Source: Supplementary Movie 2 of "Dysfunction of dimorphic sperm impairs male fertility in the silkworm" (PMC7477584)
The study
Silkworm males make two kinds of sperm, eupyrene (with a nucleus) and apyrene (without one). The authors use CRISPR/Cas9 to disrupt the genes BmSxl or BmPnldc1, and examine both kinds of sperm in the male and in the female tract after mating.

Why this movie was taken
It shows spermatozoa in the bursa copulatrix, the female organ that receives sperm at mating, of a wild-type female mated with a ∆BmSxl (BmSxl mutant) male. Females in this part of the study were mated for 4 h and dissected. A matching movie shows females mated with wild-type males. This is a single greyscale transmitted-light view with no fluorescent marker visible. The two sperm types are not labelled in the frames. Frame interval and total duration are not stated, and no clock is printed. Scale bar 100 µm.

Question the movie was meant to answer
What do spermatozoa from a ∆BmSxl male look like in the bursa copulatrix, and how, if at all, do they move?

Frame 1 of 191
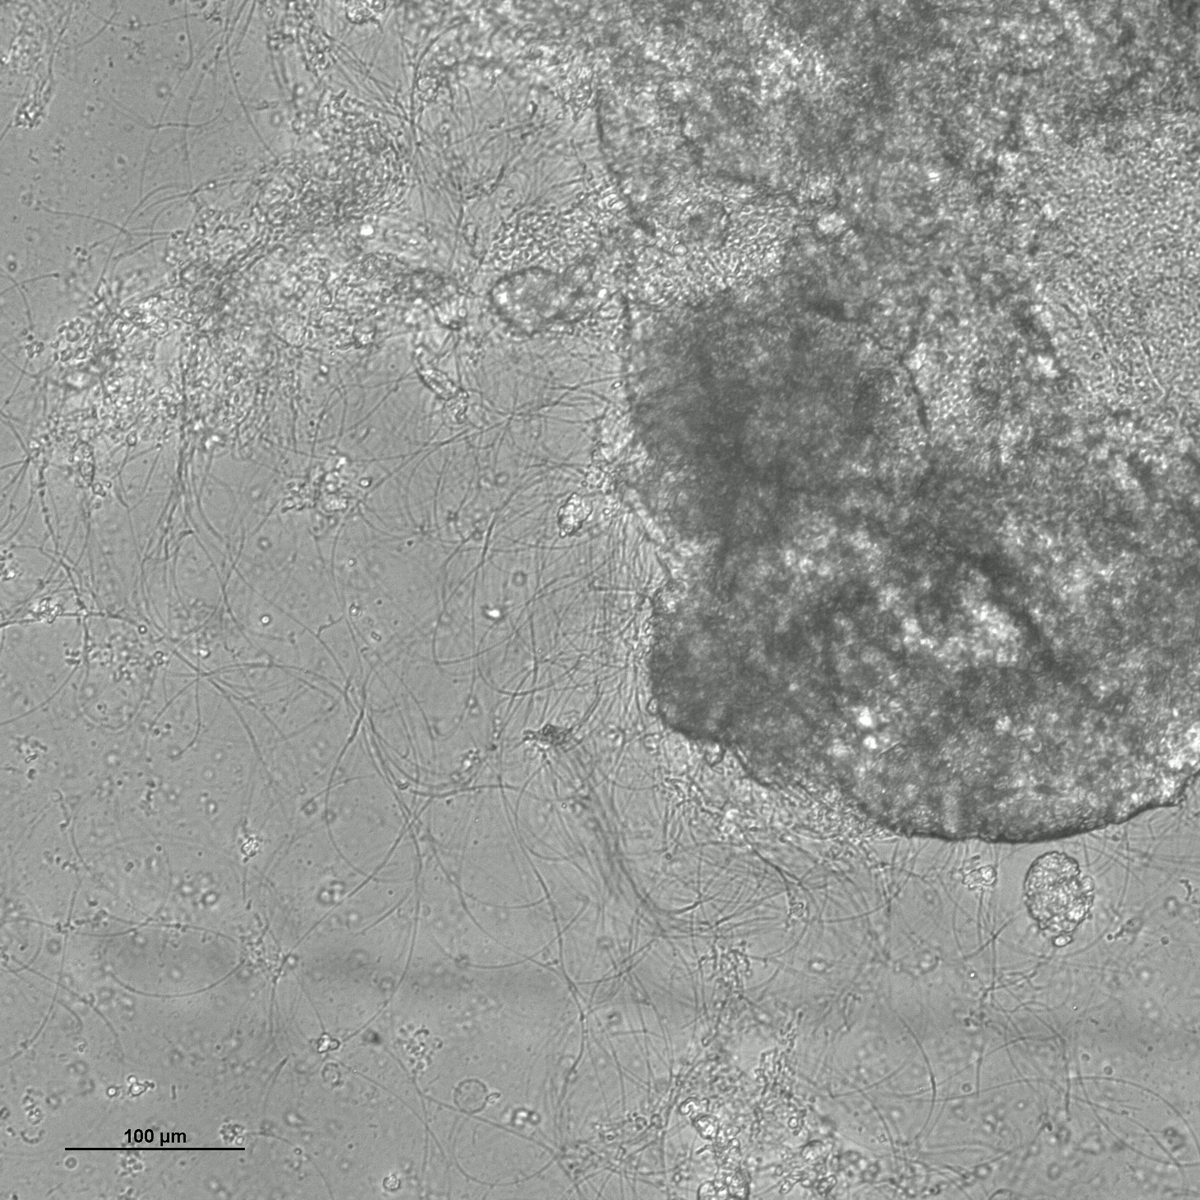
Spermatozoa delivered by a ∆BmSxl male lie spread around a dense, opaque mass, probably part of the dissected bursa copulatrix or the packed spermatophore contents, with granular secretion and round cells or vesicles among them. Long, thin filaments, many well over 100 µm, are the sperm themselves, mostly flagellum. Mating has therefore transferred sperm into the female.

In normal silkworm matings, eupyrene sperm arrive mainly in bundles while apyrene sperm are already single. Secretions from the male tract, including a protease, activate apyrene motility and help separate the eupyrene bundles, and sperm then move on to the spermatheca. Vigorous apyrene beating is thought to stir the contents and aid this separation and migration. The experiment asks whether losing BmSxl disturbs these steps.

Many filaments here lie singly as smooth, open arcs, while others run side by side in loose strands, some fanning out from the granular clumps and the edge of the mass. At least part of the population is thus dispersed, though the strands could be incompletely separated bundles or merely sperm aligned during dissection. Without a nuclear marker I cannot assign either type, and curved tails in one still frame cannot show whether the flagella are beating; later frames must decide that.

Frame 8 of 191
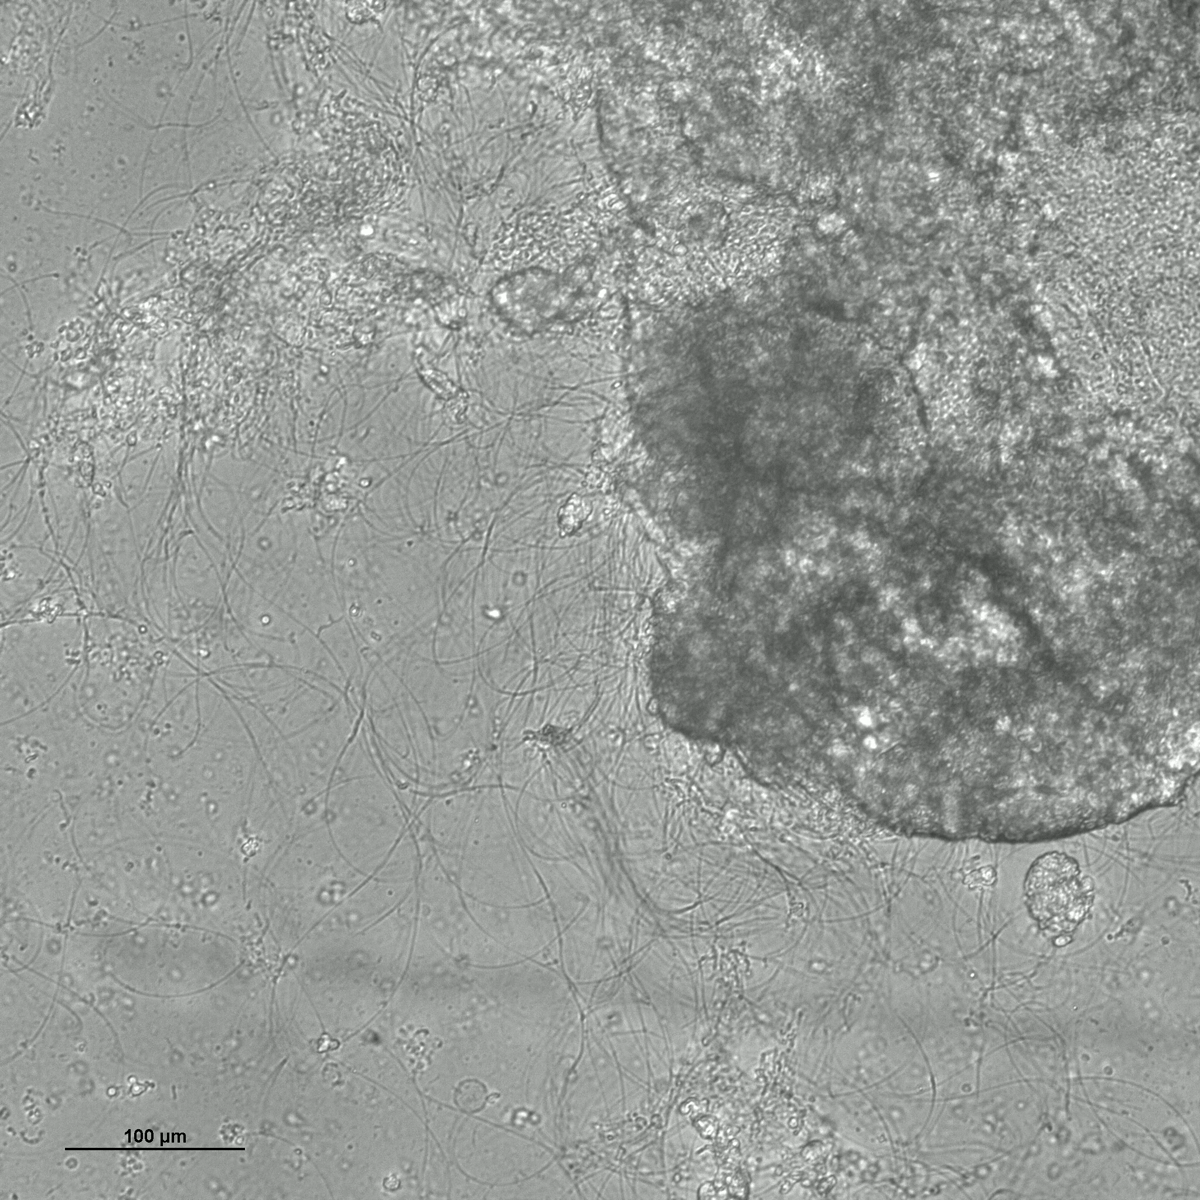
Most of the sperm from the ∆BmSxl male show no detectable beating or swimming over this short stretch. Single arcs, crossing tails and loose strands beside the dense mass keep the same curvature and crossing points, and the clumps and vesicles among them also stay put, so nothing is visibly stirring the fluid. At most, a few faint tails and specks far from the mass differ slightly, too little to call a beat.

A beating flagellum needs dynein to slide its axonemal microtubules, which would change the tail's shape from frame to frame. These fixed curves therefore look like resting or stuck flagella. Possible causes are an axonemal or energy defect, failed activation by male secretions, or tails adhering to secretion or glass after dissection. The evidence so far is thin, because several of these frames repeat and the stretch holds only about three different images of unknown spacing, which could miss slow or intermittent beating. The matching wild-type movie is needed before blaming BmSxl loss, and the still sperm cannot yet be assigned to either type.

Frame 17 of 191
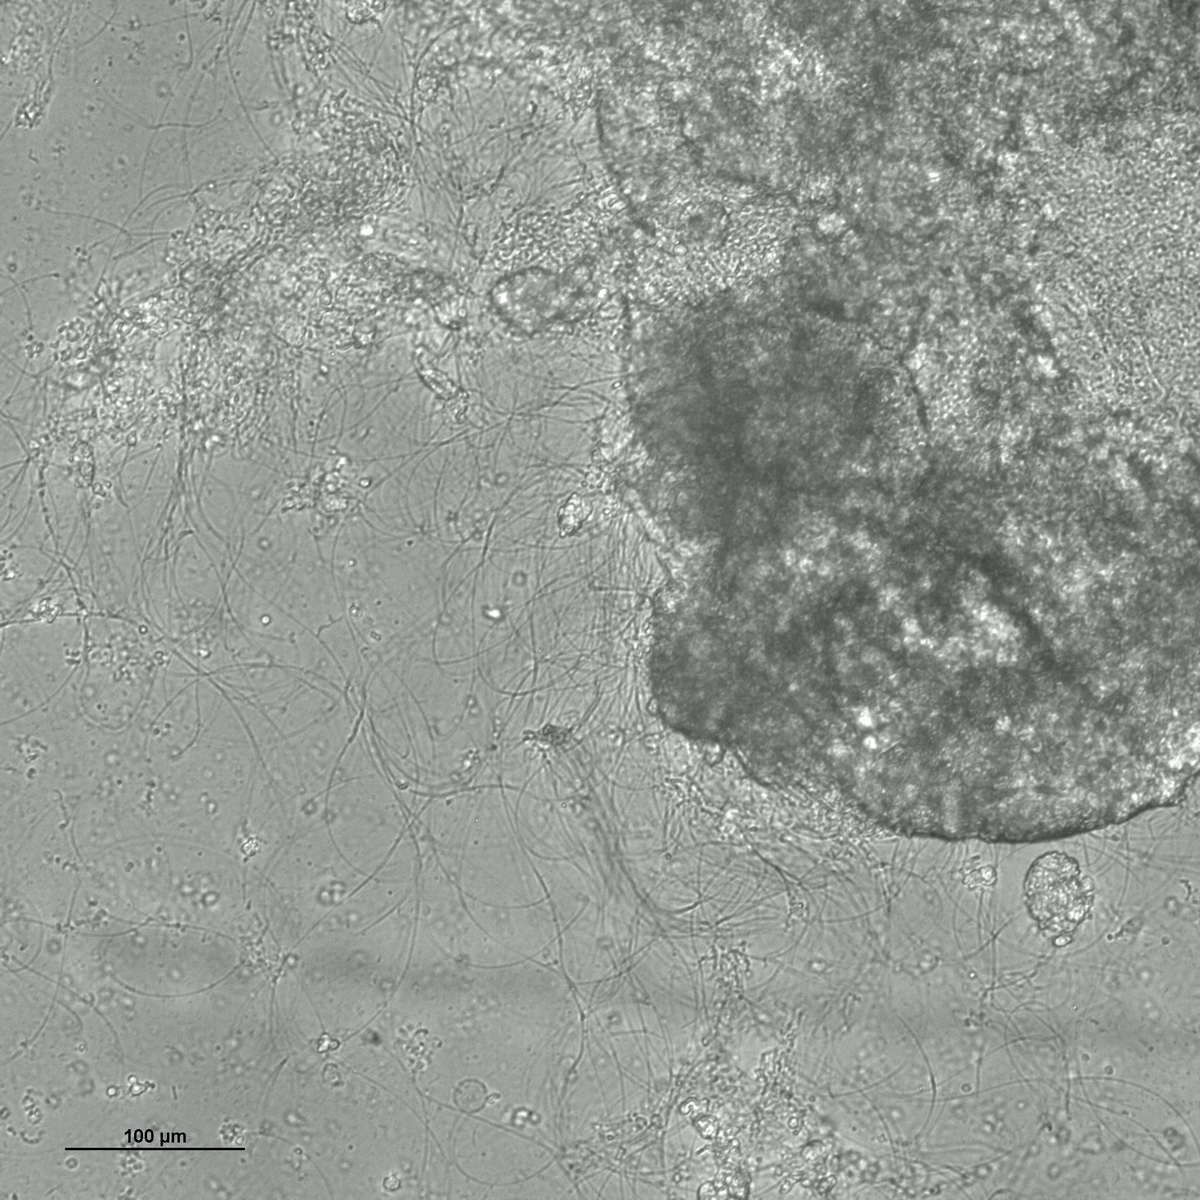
The sperm from the ∆BmSxl male stay still. Across this interval the single arcs, the forked strand of aligned tails and their crossing points keep their shape, with no bend travelling along a flagellum and no sperm advancing. Any slight differences in faint tails are no larger than frame-to-frame flicker, so the hint of change noted at frame 8 is not supported as beating.

The new information is mainly persistence. A tail held at one point could still bend along its free length, yet even lone tails well away from the dense mass and granular clumps hold their curves. That makes patchy sticking a weaker explanation, though adhesion along whole tails would also hold them. A few tiny free specks in the open fluid do jitter, mostly by well under 1 µm and in no shared direction, while the clumps beside the mass stay put. That is what thermal motion would do, not the stirring expected from beating flagella, and it suggests the open fluid is not a rigid gel. Inactive axonemes or failed activation remain possible, but slow or intermittent beating still needs a longer stretch to exclude.

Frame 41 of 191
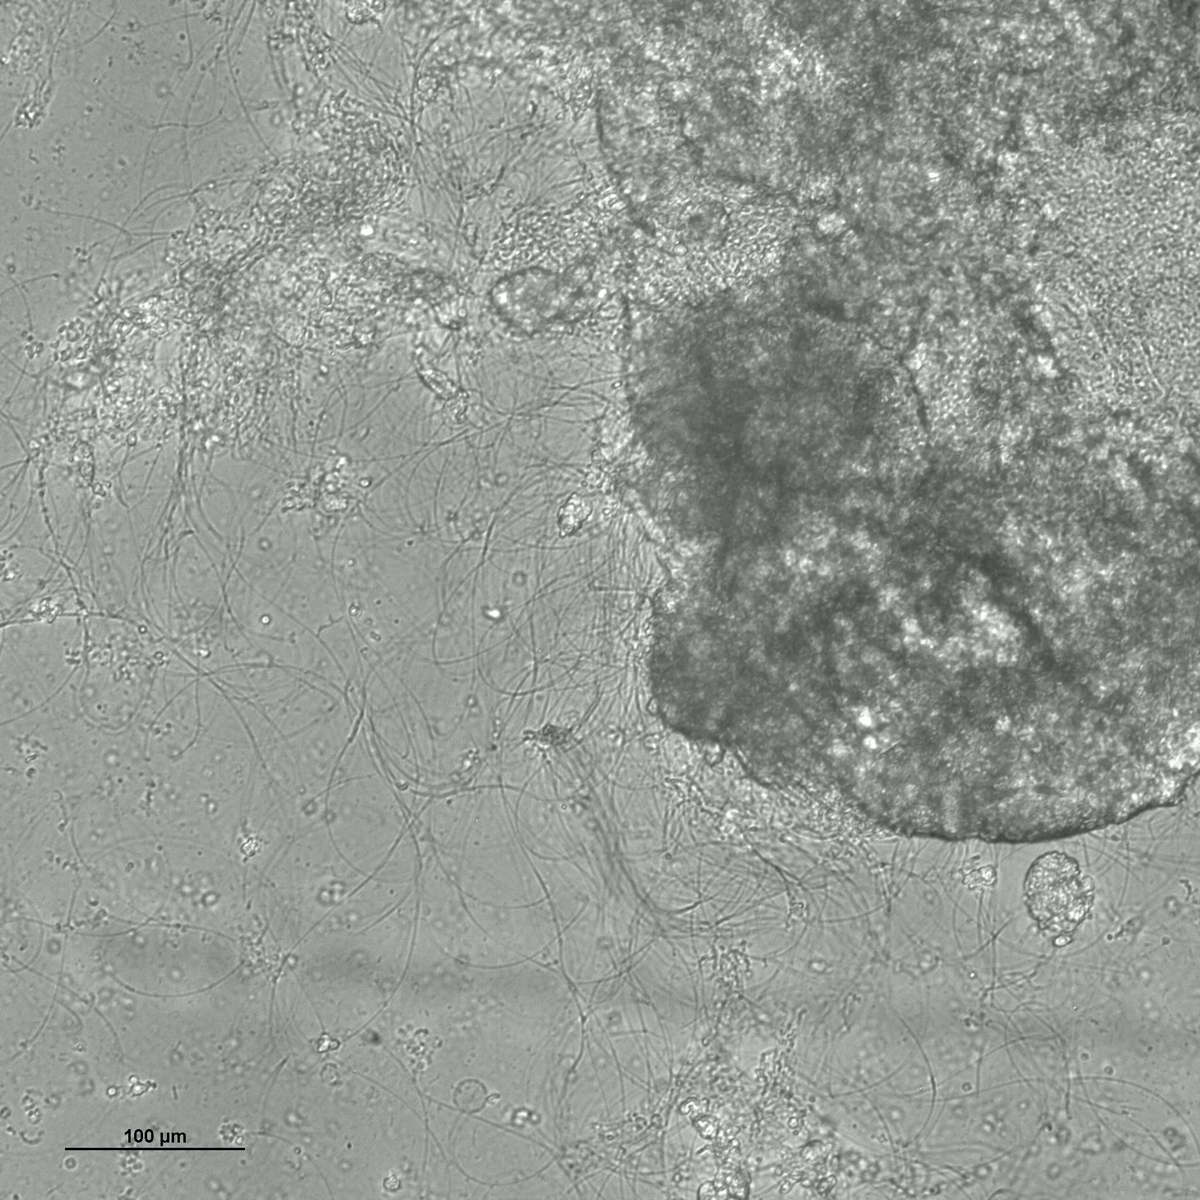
The sperm from the ∆BmSxl male remain quiescent, and this longer stretch weakens the idea that beats were missed by chance. Independently beating flagella would be caught at different phases of their cycles, so at least some tails should appear reshaped. Instead, the tails fanning from the granular clump, the forked strand and the long single arcs keep their bends and crossings, and no sperm clearly advances. A few faint tails are too poorly resolved to rule out slight bending.

The aligned strands also do not loosen further, so no separation of sperm is visible here. If apyrene sperm are among these filaments, they are not providing the vigorous stirring expected of activated ones. Small free particles in the open fluid shift by about 0.4 µm, a few by more than 1 µm, without a common direction, while large clumps and tails hold their places. The fluid there is therefore loose enough for thermal wandering, yet nothing is driving it. The stillness does not yet distinguish an axonemal defect from failed activation, or from tails stuck down during dissection.

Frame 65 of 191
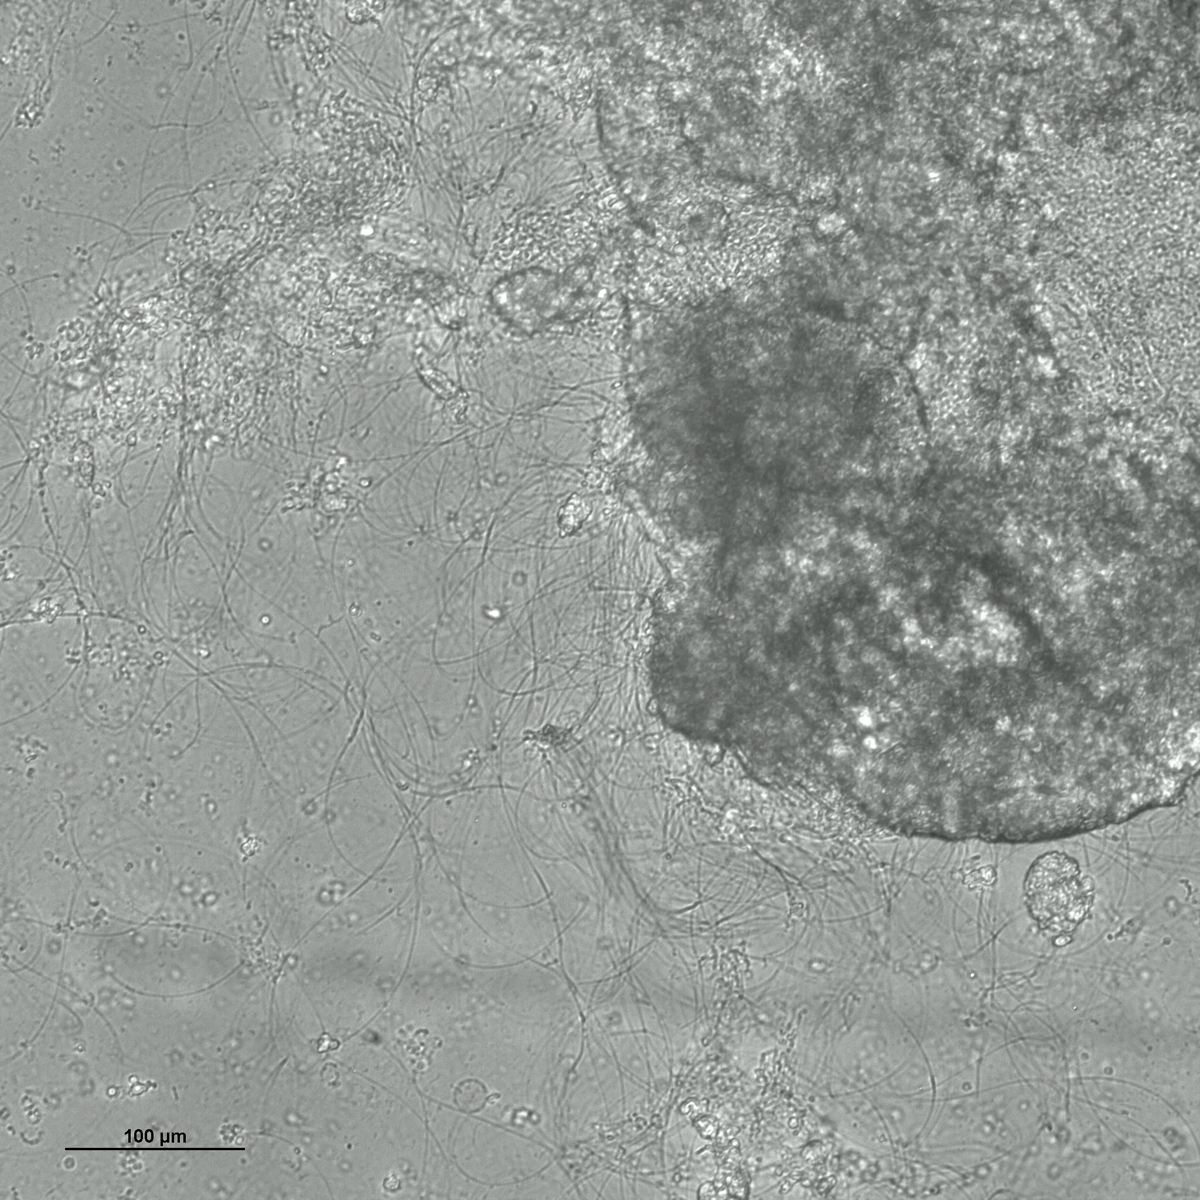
The sperm from the ∆BmSxl male still show no flagellar beating or progression. The forked strand, the tails leaving the granular clump and the long single arcs keep their bends and crossings, and no strand opens further. Stillness has now lasted about a third of the recording, so it looks like a stable state rather than a brief pause, although its real duration is unknown.

The dense mass also holds its outline. If it includes bursa wall, its muscle is not visibly contracting, so neither sperm beating nor tissue squeezing is mixing the contents here. The tiniest free particles do move, typically by about 0.4 µm and in a few cases 1–2 µm, in unrelated directions, while larger clumps and tails stay put. That is probably thermal jostling in fluid. It argues against a stiff gel around the particles, but leaves adhesion of the tails, failed activation and an axonemal or energy defect all possible.

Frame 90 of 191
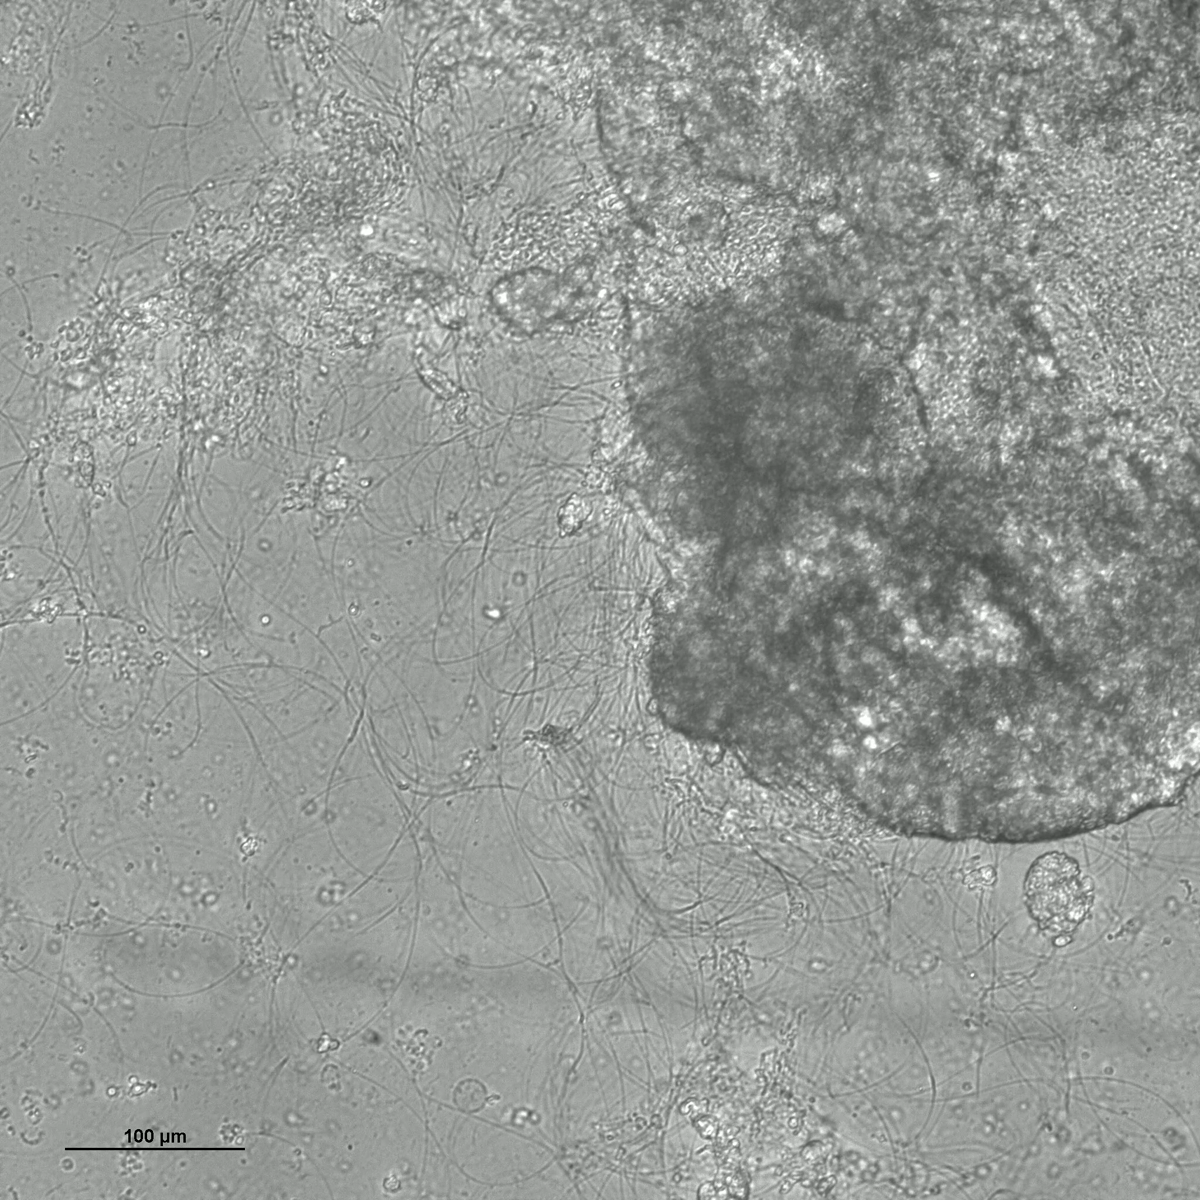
The sperm from the ∆BmSxl male remain quiescent nearly halfway through the recording. The tails hanging from the granular clump, the crossing fan of filaments below it and the forked strand keep the same bends and contacts, and no sperm advances. The tiny free particles go on jostling, some by 1–2 µm, but without the shared or swirling paths that nearby beating would impose.

What this stretch adds is that no sperm has visibly switched on. If male secretions were still activating motility, beating would probably begin in a few cells and spread, yet no such start appears, though the movie may be short compared with activation. In normal matings, a prostatic protease activates apyrene sperm and is thought to release arginine as fuel for sperm energy metabolism (PMC10926456). Failure of that supply and failure of the axoneme itself would look alike here, as would damage or adhesion during dissection. The matching wild-type movie helps with the last point: sperm there writhe and shift over a similar number of frames, so this kind of preparation does not by itself stop all motility.

